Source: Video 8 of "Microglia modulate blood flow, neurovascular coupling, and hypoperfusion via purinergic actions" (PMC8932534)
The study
The authors remove microglia, the brain's resident immune cells, from mice or interfere with them, and measure cerebral blood flow under several challenges.

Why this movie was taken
It belongs to the carotid occlusion experiments. In anaesthetised C57BL/6J mice, one common carotid artery (the left, per a supplementary figure) is pulled closed for 5 min and released for 5 min, three times. The movie covers the third occlusion-reperfusion period. Left panel: control mouse. Right panel: mouse depleted of microglia by about 3 weeks of PLX5622 diet. Blood flow is imaged through the intact skull by laser speckle contrast imaging (21 frames/s, 10 × 10 mm field). These are difference images; the colour bar runs from cyan to red, presumably decrease to increase. The exact reference period is not certain. White ellipses mark cortex in the middle cerebral artery territory. Labels name the phase; a clock is printed in at least some frames. Sections of 2 and 3 min were cut out, so time is not continuous.

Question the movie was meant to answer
How does cortical blood flow behave during the third occlusion and reperfusion, and does it differ between mice with and without microglia?

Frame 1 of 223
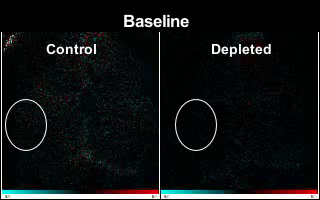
The cortical circulation of both mice is at rest before the third occlusion, with flow holding close to its reference level. The difference signal is near zero across both hemispheres and inside the middle cerebral artery territory, apart from weak mixed speckle, somewhat stronger in the control and toward its midline, that shows no coherent rise or fall. Because these images show change, they cannot say whether absolute flow matches between the mice, or whether two earlier occlusions have already shifted it.

Each hemisphere is fed largely by its own internal carotid, through the middle and anterior cerebral arteries. When one carotid closes, pressure falls downstream, and blood can be rerouted through the circle of Willis and pial collaterals while arterioles, through their smooth muscle, and probably capillary pericytes relax to lower resistance. Reopening tests the reverse adjustment, and repetition tests whether it holds up.

Microglia are known from other work to touch vessels, neurons and astrocytes with motile processes and to sense purines through P2Y12 receptors, so they could help tune vessel tone. PLX5622 blocks CSF1R signalling, which microglia need to survive. The comparison asks whether cortex without them adapts as well; CSF1R inhibition can also affect other macrophages, including those around vessels.

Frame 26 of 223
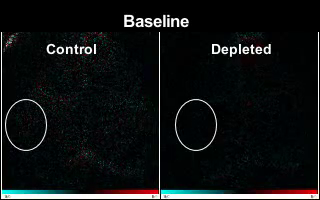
Cortical flow stays at its reference level in both mice, with the carotid still open. Neither the middle cerebral artery territory nor the opposite hemisphere shows a coherent rise or fall, only weak mixed speckle, which fades slightly in the control without taking a direction. Vessel tone and perfusion pressure therefore show no visible change over this stretch, in the depleted mouse as in the control. The stretch carries no clock, however, and if the reference was taken from it, a near-zero signal is partly built in. It cannot rule out slow drift over minutes, or show how much time separates it from the coming occlusion.

The stronger speckle in the control should not be read as livelier flow with microglia present: it mixes increases and decreases pixel by pixel, and could as easily reflect the skull, small movements or noise as vascular fluctuation. A stable difference signal also leaves open whether the two cortices rest with the same dilator reserve, which only the fall in pressure at occlusion can test.

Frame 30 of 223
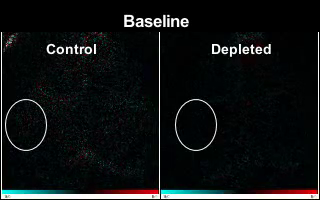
Cortical flow does not visibly change in either mouse over this short interval: the carotid is still open, and neither the middle cerebral artery territory nor the opposite hemisphere departs from its reference level.

The control's speckle keeps almost the same grain in the same places, which weakens the idea that it reflects moment-to-moment vascular fluctuation. Heartbeat or slow vasomotion, the rhythmic contraction of arteriolar smooth muscle, would be expected to make whole vessels or regions brighten and dim together. A small fixed mismatch with the reference image, or frames smoothed by the video processing, is more likely, so faint or fast fluctuations cannot be excluded. The difference in speckle between control and depleted mice therefore still says nothing about what microglia do for resting flow.

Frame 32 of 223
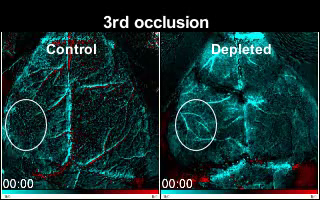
The depleted cortex enters the third occlusion (clock 00:00) with flow already below the reference, but this image probably does not yet show a response to carotid closure. The depleted mouse's deficit lies on both sides of the midline: branching surface vessels and tissue in the middle cerebral artery territory, frontal cortex and, more weakly, the opposite hemisphere are all reduced. In the control, the territory shows only a weak, grainy decrease, and much of the vessel signal is paired decrease and increase along opposite edges, which means that the head lies slightly differently than in the reference.

The common carotid also feeds the external carotid, so tissue beside the skull on that side should lose flow when it closes. That tissue is instead at or above reference in both mice. The pattern also appears complete in one step, together with the change of label. The simplest reading is a cut between recordings, with the reference taken some time earlier, perhaps before the first occlusion. The deficit would then be what two earlier occlusions, time under anaesthesia and head movement have left behind. It is larger in the depleted mouse, which could mean poorer recovery from those cycles without microglia, but lower systemic pressure could look the same.

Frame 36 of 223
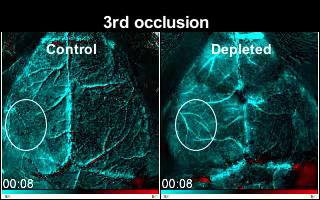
Carotid closure now takes effect, first in the control. Between about 2 and 8 s, flow falls across the occluded hemisphere of the control: the deficit in the middle cerebral artery territory and in posterior cortex almost triples, and posterior cortex falls furthest, while the opposite hemisphere dims only a little. Tissue beside the skull on the same side drops from above to below reference as well, as expected when the common carotid, which feeds both brain and face, is pulled shut. Because the fall stops near the midline and fills tissue between vessels, it is true loss of perfusion rather than head shift. Posterior cortex may lie at the end of the collateral supply.

In the depleted mouse, the same signs begin later, mostly from about 6 s. The occluded side deepens moderately from its already lowered start, and the tissue beside the skull has only just begun to fall. Its opposite hemisphere lightens slightly, perhaps because blood pressure or blood is redistributed, or because the head is moving.

A fall this fast is probably mostly passive. Closure came a few seconds apart in the two mice, so their depths cannot be compared yet, and neither cortex shows recovery.

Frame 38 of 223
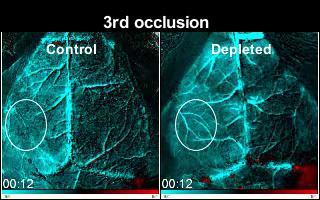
The occluded hemisphere is still losing flow at 12 s in both mice, so dilation and collateral supply are not yet keeping up with the pressure loss. In the control, the loss deepens together in the middle cerebral artery territory, frontal cortex and posterior cortex, each by about a third of its existing deficit, with little change across the midline. The same spatial pattern simply grows, which fits one upstream pressure fall acting on the whole hemisphere. Posterior cortex remains lowest, in line with poor collateral supply there.

In the depleted mouse, the fall continues evenly between 8 and 12 s through frontal cortex, the middle cerebral artery territory and posterior cortex, and the tissue beside the skull now loses flow as well, so its carotid is closed.

Vessels of the depleted mouse's opposite hemisphere show a sharper decrease, while the tissue between them does not change. Blood lent across the circle of Willis, or a dip in systemic pressure, should lower tissue and vessels together, so a small head movement is the likelier cause. The darker midline sinus may have the same origin and is not good evidence of reduced drainage.

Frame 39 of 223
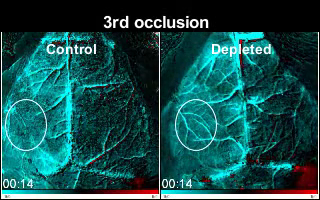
The occluded hemisphere stays underperfused at 14 s in both mice, and the fall is slowing. In the control, posterior cortex still loses flow and nears the bottom of the displayed range, so its true deficit may be larger than it looks, while the middle cerebral artery territory falls only a little more. In the depleted mouse, frontal cortex and the middle cerebral artery territory hold about the same deficit. This slowing could mean that collateral inflow and early arteriolar dilation are beginning to balance the pressure loss, or simply that the passive fall is nearly complete. Neither cortex shows recovery, so two seconds cannot separate these.

In the depleted mouse, the anterior midline sinus brightens along one edge as the other darkens further. A real flow change would not be expected to split a vessel lengthwise, so the head has shifted slightly during closure. Diffuse loss in tissue between vessels is the better evidence. Counted from each mouse's own state at 00:00, that loss is larger in the control than in the depleted mouse, whose final depth owes a good part to the deficit it started with.

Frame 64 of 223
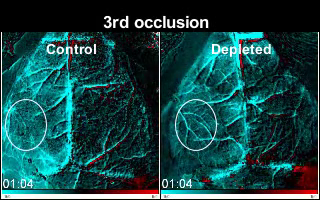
The depleted cortex regains part of its tissue perfusion during the first minute, although the carotid is still closed. In the middle cerebral artery territory, the deficit lightens between about 18 and 50 s and then levels off, recovering about two-thirds of what was lost since 00:00. Tens of seconds is slow enough for arterioles to dilate and for pial collaterals to carry more blood, so some compensation probably works without microglia. However, the opposite hemisphere and the tissue beside the skull also drift toward reference, so a rise in systemic pressure contributes to part of it or could do so. Frontal cortex and the territory's surface vessels stay clearly reduced, but most of that reduction was already there at 00:00.

The control reaches its lowest flow at about 16–30 s and starts to recover only after about 40 s. By 64 s, its territory has regained roughly a quarter of its loss, and posterior cortex remains deepest. In one study of untreated mice, temporal cortex returned to 90% of baseline within 30 s of carotid occlusion (PMC10815552), so even this control adapts slowly to its third occlusion. This early phase does not show better compensation with microglia present.

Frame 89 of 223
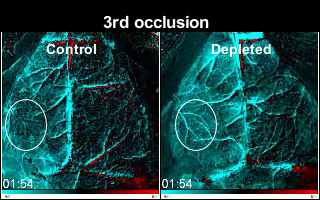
The control cortex keeps regaining flow while its carotid is still closed. Between about 64 and 114 s, its deficit lightens gradually in the middle cerebral artery territory, frontal cortex and the cortex medial to the territory. Posterior cortex improves too but stays clearly reduced. This pace fits arteriolar dilation and growing collateral inflow. Because the recovery is much stronger on the occluded side than across the midline, a uniform image offset is unlikely to explain it, though a modest rise in systemic pressure could add to it.

The depleted cortex gives back about half of its early recovery, mostly before about 01:30. Tissue in the territory and behind it returns toward a deeper deficit, and surface vessels stay reduced. The opposite hemisphere and the tissue beside the skull also lose flow, by somewhat less, so falling systemic pressure probably accounts for part of the relapse and poorly sustained dilation for the rest.

My earlier reading that compensation was no better with microglia held only for the first minute: the control now recovers later but further. With one mouse per condition, this suggests, but cannot establish, a role for microglia in sustaining dilation.

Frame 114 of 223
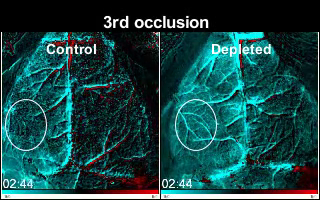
Both cortices settle near a new balance while the carotid stays closed. In the control, the middle cerebral artery territory and posterior cortex each regain slightly more flow until about 02:20 and then hold, at roughly half to two-thirds of their deepest deficit. Holding that gain fits sustained arteriolar dilation and collateral inflow better than a brief rebound, and the opposite hemisphere hardly changes, so rising systemic pressure is not needed to explain it.

The depleted cortex does not resume recovery. Its frontal cortex and territory vessels remain reduced, and the diffuse deficit deepens marginally. Its opposite hemisphere dims by at least as much, so the difference between its two sides stays the same. This late drift is therefore not a further failure of the occluded side. It looks like a fall shared by both hemispheres, such as lower systemic pressure or a change in the gases of the blood.

The gap between the mice is persistent, not just a matter of timing. Weaker dilator signalling without microglia could explain it, but so could different collateral anatomy or lasting effects of the earlier occlusions.

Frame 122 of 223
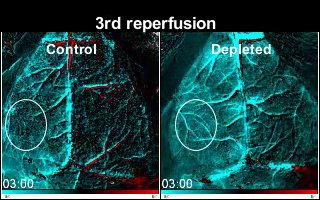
Neither cortex shows reperfusion yet: the label now announces carotid release, but at 03:00 both circulations still hold the pattern of late occlusion. In the control, the middle cerebral artery territory keeps about half of its deepest deficit, and posterior cortex and the vessels draining toward the midline remain more reduced. In the depleted mouse, frontal cortex, territory vessels and the diffuse deficit are unchanged. Tissue beside the skull on the occluded side, fed through the external carotid, is still below reference in both mice, so the common carotid has probably not yet reopened.

Closure lowered flow within seconds, so restored carotid pressure would be expected to raise it about as quickly, by passive inflow before arterioles readjust their tone. The clock still counts the occlusion, so this image probably falls right at the switch and says nothing about whether reperfusion works. The 2 min cut may also lie near here, so the length of this plateau is uncertain.

This is the state from which release will be judged: arterioles that are still dilated could let flow overshoot when pressure returns.

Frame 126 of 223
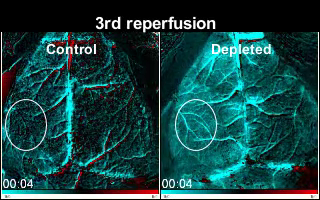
The carotid's reopening reaches the control's circulation within seconds. Tissue beside the skull on the occluded side swings from below reference to well above it between 0 and about 5 s, because the common carotid also feeds the external carotid and muscle left dilated by lack of flow now refills. The occluded cortex gains at the same moment: posterior cortex and the middle cerebral artery territory each lose about a third of their remaining deficit, and frontal cortex improves too, while the opposite hemisphere dims slightly. A gain this fast and one-sided is probably passive inflow through the reopened carotid. It stops short of reference and does not overshoot.

The depleted cortex shows no reperfusion by 4 s: frontal cortex and territory vessels stay reduced, and the diffuse deficit deepens slightly on both sides. The tissue beside its skull has not risen either, so its carotid has probably not yet reopened. Late release explains this better than high cortical resistance, and it cannot be blamed on missing microglia.

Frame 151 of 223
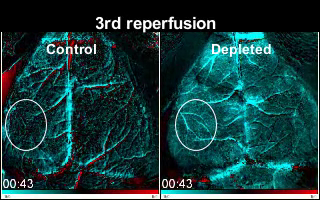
The depleted cortex now reperfuses, later than the control. The occluded side regains flow between about 10 and 28 s, then levels off, in the middle cerebral artery territory, frontal and posterior cortex alike. Tissue beside the skull rises over the same seconds, so the cortex follows the carotid's own reopening and the delay is probably one of release, not of the cerebral vessels. The opposite hemisphere hardly changes, so returning carotid pressure explains this better than a systemic rise.

Recovery from the reference is incomplete: frontal cortex and territory vessels remain reduced, and a diffuse deficit lies on both sides. Yet the occluded side is now only slightly lower, relative to the opposite side, than it was at 00:00. Most of the remaining deficit was therefore there before closure or is shared by both hemispheres, and little is specific to this occlusion.

The control cortex holds for about 20 s and then improves modestly, most in posterior cortex. Outside its skull, flow keeps climbing far above reference, a reactive hyperaemia in tissue starved by the occlusion. Neither cortex overshoots, as expected if collaterals and autoregulation spared it such a large oxygen debt.

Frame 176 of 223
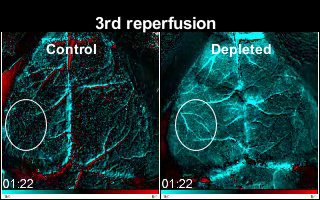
The control's posterior cortex, the region slowest to recover, regains much of its remaining flow, mostly between about 43 and 60 s and more slowly to 82 s. Its diffuse deficit thins to faint patches near its posterior edge and beside the midline, while the middle cerebral artery territory stays near reference. Passive refilling should take only seconds, so this slow tail probably reflects resistance still adjusting in the tissue least well served by collaterals. The midline sinus also shows less decrease, as expected if more blood drains from the cortex, though its paired edges make a small head shift possible. The opposite hemisphere lightens only slightly.

The hyperaemia beside the control's skull peaks at about 1 min and is already fading, the usual course as washed-out metabolites let resistance vessels regain tone.

The depleted cortex stays on its plateau, and its territory even slips back a little while the opposite side improves a little. Tissue beside its skull returns to where it stood at 00:00, without the control's large overshoot, so the carotid is delivering blood. Incomplete release is therefore a less likely reason for the lasting deficit. Raised cerebrovascular resistance could explain its one-sided part, low systemic pressure or an image offset its bilateral part.

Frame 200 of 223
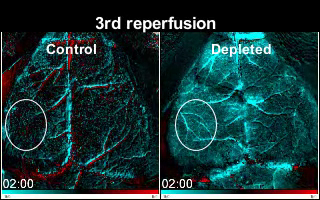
The control's middle cerebral artery territory completes its recovery, ending level with the opposite hemisphere and slightly above its own state at 00:00. The few faint spots of increase that appear in it late are no more frequent than in the opposite cortex, so they look like speckle around reference rather than overshoot. Posterior cortex loses a further part of its small remaining deficit and also ends above its 00:00 level. In this mouse, the third occlusion therefore leaves no lasting loss of flow on the occluded side. The hyperaemia beside its skull keeps fading, to about half of its peak, as resistance vessels regain tone.

The depleted cortex holds its plateau, with frontal cortex and territory vessels still reduced and a diffuse deficit on both sides. It ends this record below its own 00:00 level: the opposite hemisphere is lower, and the occluded side has lost about twice as much. Nearly two minutes after release, a merely delayed recovery looks less likely. About half of the new loss is shared by both sides and could be systemic. The other half is confined to the occluded side and could be raised cerebrovascular resistance.

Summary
Each carotid feeds mainly its own hemisphere. When it closes, the cortex depends on the circle of Willis, pial collaterals and arteriolar dilation. The step at 00:00 is probably a cut between recordings, not the effect of closure: both mice start the third occlusion below the earlier reference, slightly in the control and clearly, on both sides, in the depleted mouse. Closure then lowers flow from about 2–4 s in the control and about 6 s in the depleted mouse, over some 10 s, deepest in the control's posterior cortex.

The depleted territory regained about two-thirds of its new loss by 50 s, then gave back half of that. The control began to recover at about 40 s and continued until about 02:20, holding the gain with the carotid still closed, which probably reflects sustained dilation and collateral inflow.

After release, the control's cortex gained flow within 5 s and its territory was level with the opposite hemisphere by 02:00. The depleted cortex gained at about 10–28 s, in step with tissue outside its skull, then stayed reduced on both sides. Reactive hyperaemia appeared outside the control's skull, peaking at about 1 min, but in neither cortex. Slight head shifts make tissue between vessels the better evidence.

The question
The movie answers partly. Flow falls on the occluded side in both mice (frames 33–40), by more in the control when each is counted from its own 00:00 state. Compensation in the first minute is not better in the control (frame 64), but by frames 89–114 the control has recovered further and holds it. By the end, the control is slightly above its 00:00 level, and the depleted mouse is below it on both sides, more so on the occluded side (frame 200). This fits a role for microglia in sustaining adaptation to repeated pressure changes.

It cannot establish that role: there is one mouse per condition, closure and release differ by seconds, much of the depleted deficit precedes this occlusion or is bilateral, and 2 and 3 min are missing. Images of change cannot rank absolute flow; another study found about 20% higher resting flow and weaker carbon dioxide responses, the latter only as a trend, after microglial elimination (PMC8421455). PLX5622 also depletes some border-associated macrophages (PMC8990748).

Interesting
1. The control's posterior cortex lost most flow and recovered last. Its posterior cerebral artery may depend on this carotid, or its collaterals may be sparse. The pattern is clear in this mouse; the cause is a guess. Vascular casting after imaging would test it across animals.

2. The depleted cortex began to recover within 40 s, then lost ground. Dilation may start without microglia but not persist. Part of the relapse also appears in the opposite hemisphere and outside the skull, so I am moderately sure of the pattern and unsure of the cause. Two-photon measurement of arteriole diameter with arterial pressure recorded, repeated under P2Y12 blockade, would separate vessel tone from systemic pressure.

3. The depleted mouse starts this occlusion with a bilateral deficit that grows late in occlusion and stays after release. Deficits may accumulate over the three cycles, or blood pressure or carbon dioxide may have fallen. In mice lacking two nitric oxide synthases, the opposite temporal cortex also stayed below baseline after carotid occlusion (PMC10815552), so a dilator defect can be bilateral. I am fairly sure of the signal but not that it is vascular. Continuous raw images of all three cycles, blood pressure and gas monitoring, and a sham-occluded depleted mouse would test this.

